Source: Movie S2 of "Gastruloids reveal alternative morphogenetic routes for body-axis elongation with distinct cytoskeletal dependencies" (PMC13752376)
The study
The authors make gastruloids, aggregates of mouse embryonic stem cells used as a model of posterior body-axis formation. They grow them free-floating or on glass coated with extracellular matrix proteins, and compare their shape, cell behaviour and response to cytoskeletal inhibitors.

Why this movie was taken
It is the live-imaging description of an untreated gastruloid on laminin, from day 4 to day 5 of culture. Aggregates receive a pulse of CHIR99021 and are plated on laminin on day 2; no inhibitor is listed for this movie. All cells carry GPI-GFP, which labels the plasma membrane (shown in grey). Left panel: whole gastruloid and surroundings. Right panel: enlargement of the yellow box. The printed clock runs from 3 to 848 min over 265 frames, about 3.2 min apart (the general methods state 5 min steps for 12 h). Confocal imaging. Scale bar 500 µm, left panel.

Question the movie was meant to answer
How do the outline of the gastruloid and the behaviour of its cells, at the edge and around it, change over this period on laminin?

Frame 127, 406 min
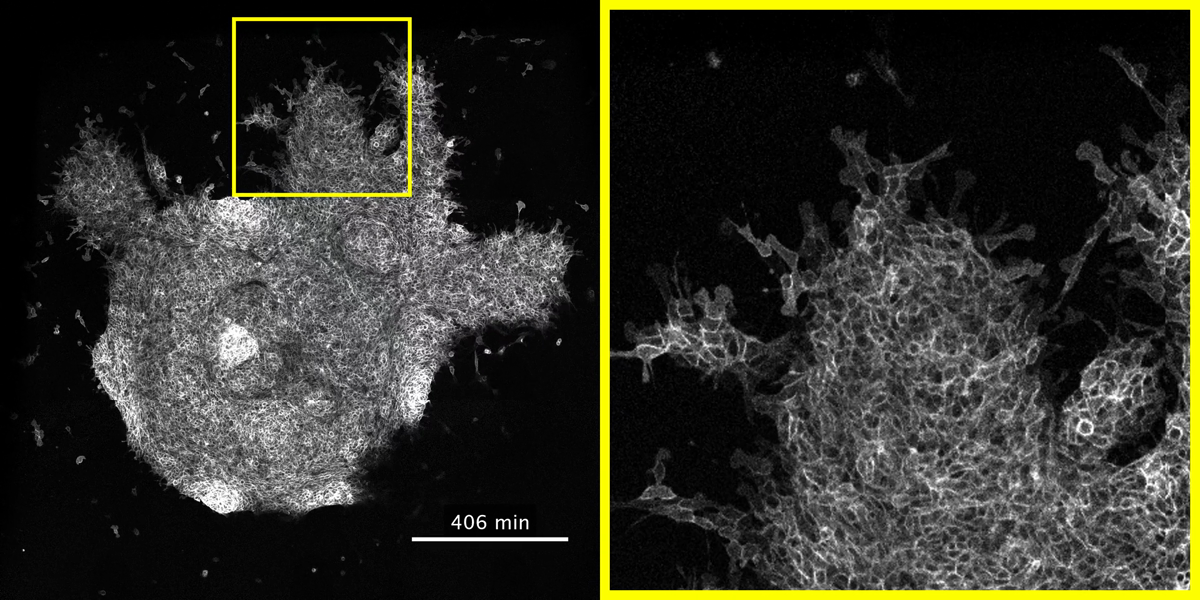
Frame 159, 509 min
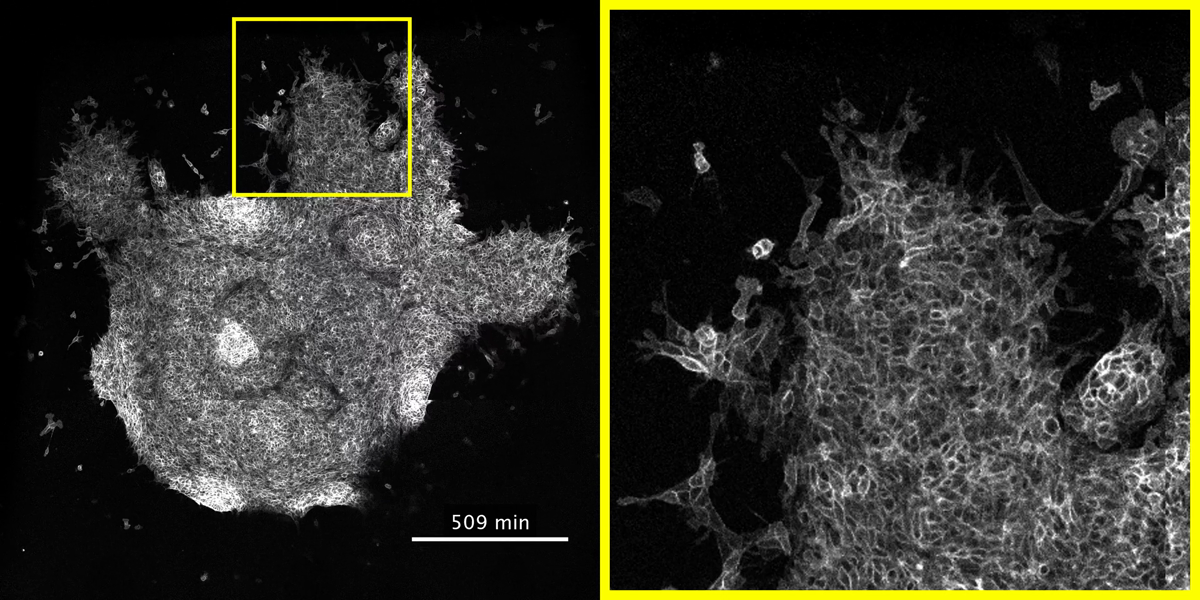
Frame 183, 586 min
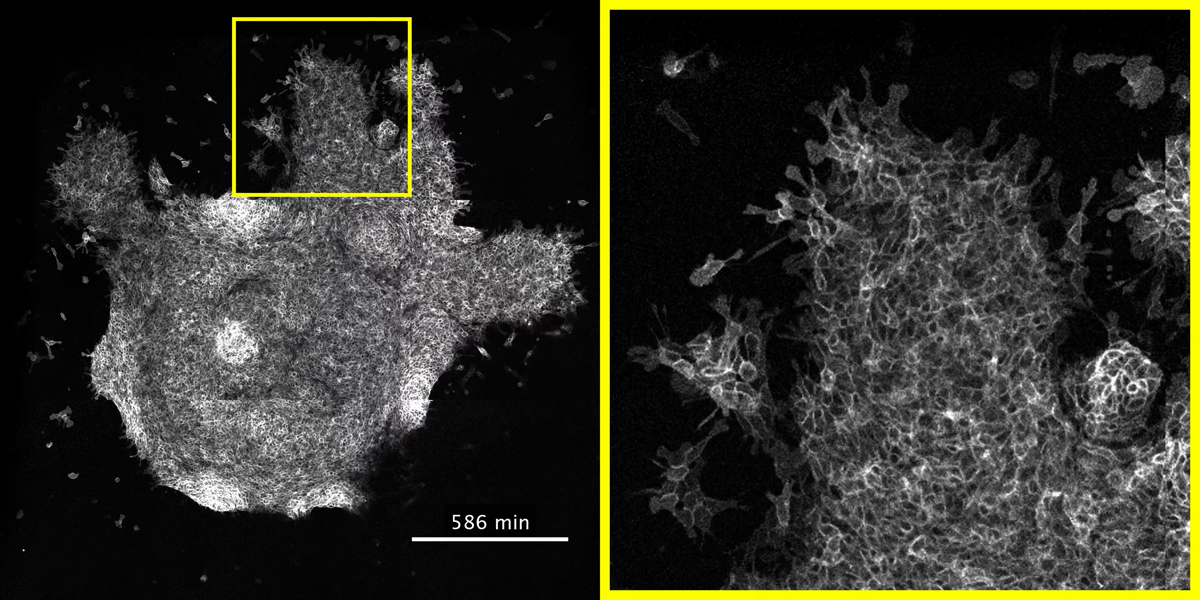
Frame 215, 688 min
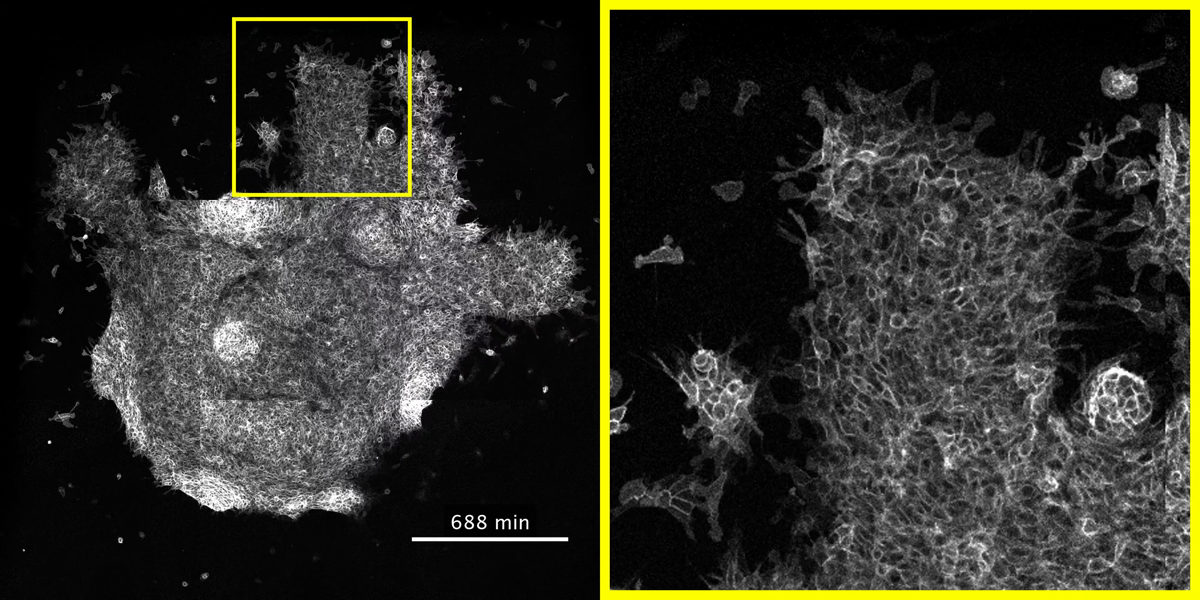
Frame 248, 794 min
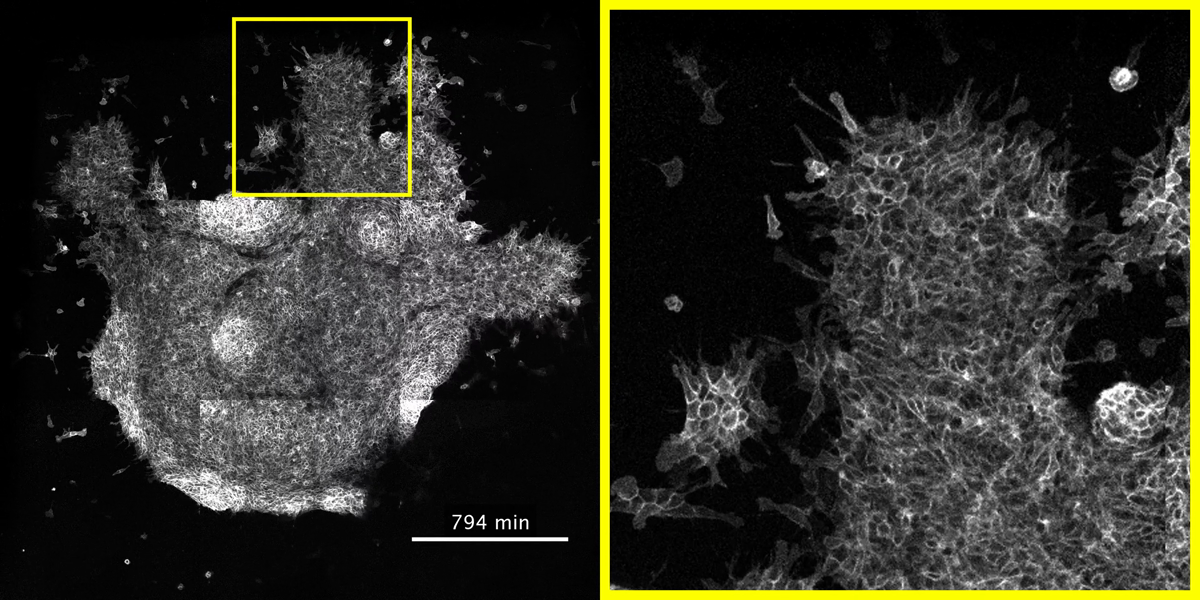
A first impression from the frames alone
Compact bright bodies sit in more than one cleft between lobes. Frames: the notes follow one island in one bay, but in the whole view another small bright body is visible from roughly 400 min to the end in the cleft beside the opposite side lobe. At early times a round, rimmed gap is also present at the base of the third lobe. The resolution there is too low to see cells. Inference: compact cohesive groups may tend to lie where lobes part, because they are sorted out of the spreading tissue, because they resist being pulled into a lobe, or because their presence helps split the margin into lobes. If it recurs, the island is part of lobe patterning and not a chance cluster.

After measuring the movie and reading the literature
Compact cell clusters flank outgrowing lobes
In this one flattened stem-cell aggregate, at least three small tight groups of cells sit in bays beside growing lobes from the start of filming, but a coarse test found no preference for bays, and the paper already describes bulges beside the lobes that carry somite genes.

The tests that would settle the first reader's interpretation are missing or negative. Nobody can remove a body or stain it in this movie, and a coarse enrichment test found no preference for clefts.

On laminin, a gastruloid flattens and sends out several migrating lobes. The first reader noticed that the tight island in the enlarged bay has a counterpart beside another lobe. The bodies are real. Three of three examined closely are multicellular and present from the first frame: one in the enlarged bay, one beside the left lobe, and one at the base of the right lobe, where the reader saw only a rimmed gap. A looser fourth lies between the left and central lobes.

One of the three, the left body, is informative about order. It starts on the lobe's shoulder, 53 µm inside the convex outline, and moves about 50 µm while its bay deepens to 241 µm. The lobe seems to grow past it. The other two do not show this: both lay in bays from the start, both moved 75-85 µm, one about as far as its lobe tip, and their depth rank fell slightly.

Preference for clefts is not supported. Of the 16 strongest bright margin patches in each frame, five lie in the deepest quarter, against four by chance, and many lie on smooth rim. The detector recovered none of the four known bodies in the first frame and three of four in each later frame, so only the later frames count, and weakly.

Two of five other movies opened, both inhibitor-treated, clearly show compact bulges separated by notches. The reporter movie shows low-T/Bra lumps between T/Bra-bright lobes, at low resolution. Two movies were not decisive.

The source paper largely accounts for the bodies. It reports bulging structures that often flank the streams and express somite-associated genes, and its supplement shows UNCX4.1 clusters round the margin, one in the notch at a stream base, and a central dome like the one here. Somite-like identity is the best guess. E-cadherin-positive, endoderm-like islands are the main rival: known in free-floating gastruloids, but in the supplement the E-cadherin patches lie mainly in streams and body.

What is left as new is one body in one gastruloid whose bay deepens around it. Whether the body causes the cleft is untested. Useful next steps are UNCX4.1 and E-cadherin staining after filming, removal of a body, and scoring across many gastruloids. The finding is mostly ordinary and already in the paper in fixed samples.

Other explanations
1. E-cadherin-positive endoderm-like islands sorted out of T/Bra mesoderm, about 25%. For: tight outlines and rounding of A; E-cad persists in patches; such islands are known in free-floating gastruloids. Against: SI Fig. S13D shows E-cad patches mainly in streams and body; laminin lowers endoderm markers. Needs E-cad/SOX17 staining; not possible here.
2. The bodies split or pin the margin and so pattern lobes, about 8%. For: B precedes its deep cleft. Against: 1 of 3 only; A and C move; bright patches also lie on smooth margin. Needs removal of a body; not possible here.
3. Chance position of margin clusters, about 35% (a statement about position, compatible with any identity). For: no enrichment at frames 133 and 265. Against: bodies in notches recur in S3, S7 and SI Fig. S7; the detector is coarse. Needs many gastruloids scored.
4. Debris, fold or tile artefact, under 3% for existence: cell outlines seen throughout. Tile shading does distort brightness.

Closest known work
PMC13752376 (source, opened): nearest. Same culture; bulges flanking streams with somite markers. Left as new: the live sequence for one body (B), whose bay deepens around it; not found in the passages read.
PMC9033300 (opened, passages): E-cadherin islands among T/Bra cells in free-floating mouse gastruloids, which flow to the tip and become endoderm. Same: cohesive islands separating from T/Bra cells. Differs: free-floating; islands go to the tip, not between lobes.
PMC5869006 and PMC3925315 (not opened, abstract openings only): ES-derived presomitic tissue; adhesive sorting in embryoid bodies.

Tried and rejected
Template tracking of B and C stuck through integer rounding; replaced by positions read by eye. Percentiles of hand-picked bodies were not used as an enrichment test, since they were picked for being in clefts. The detector in a check found no enrichment, but recovered 0 of 4 bodies at frame 1, so that frame was set aside. 'Bodies stay put' was rejected as a general rule: A and C move 75-85 µm. 'Appears near 400 min' was rejected.

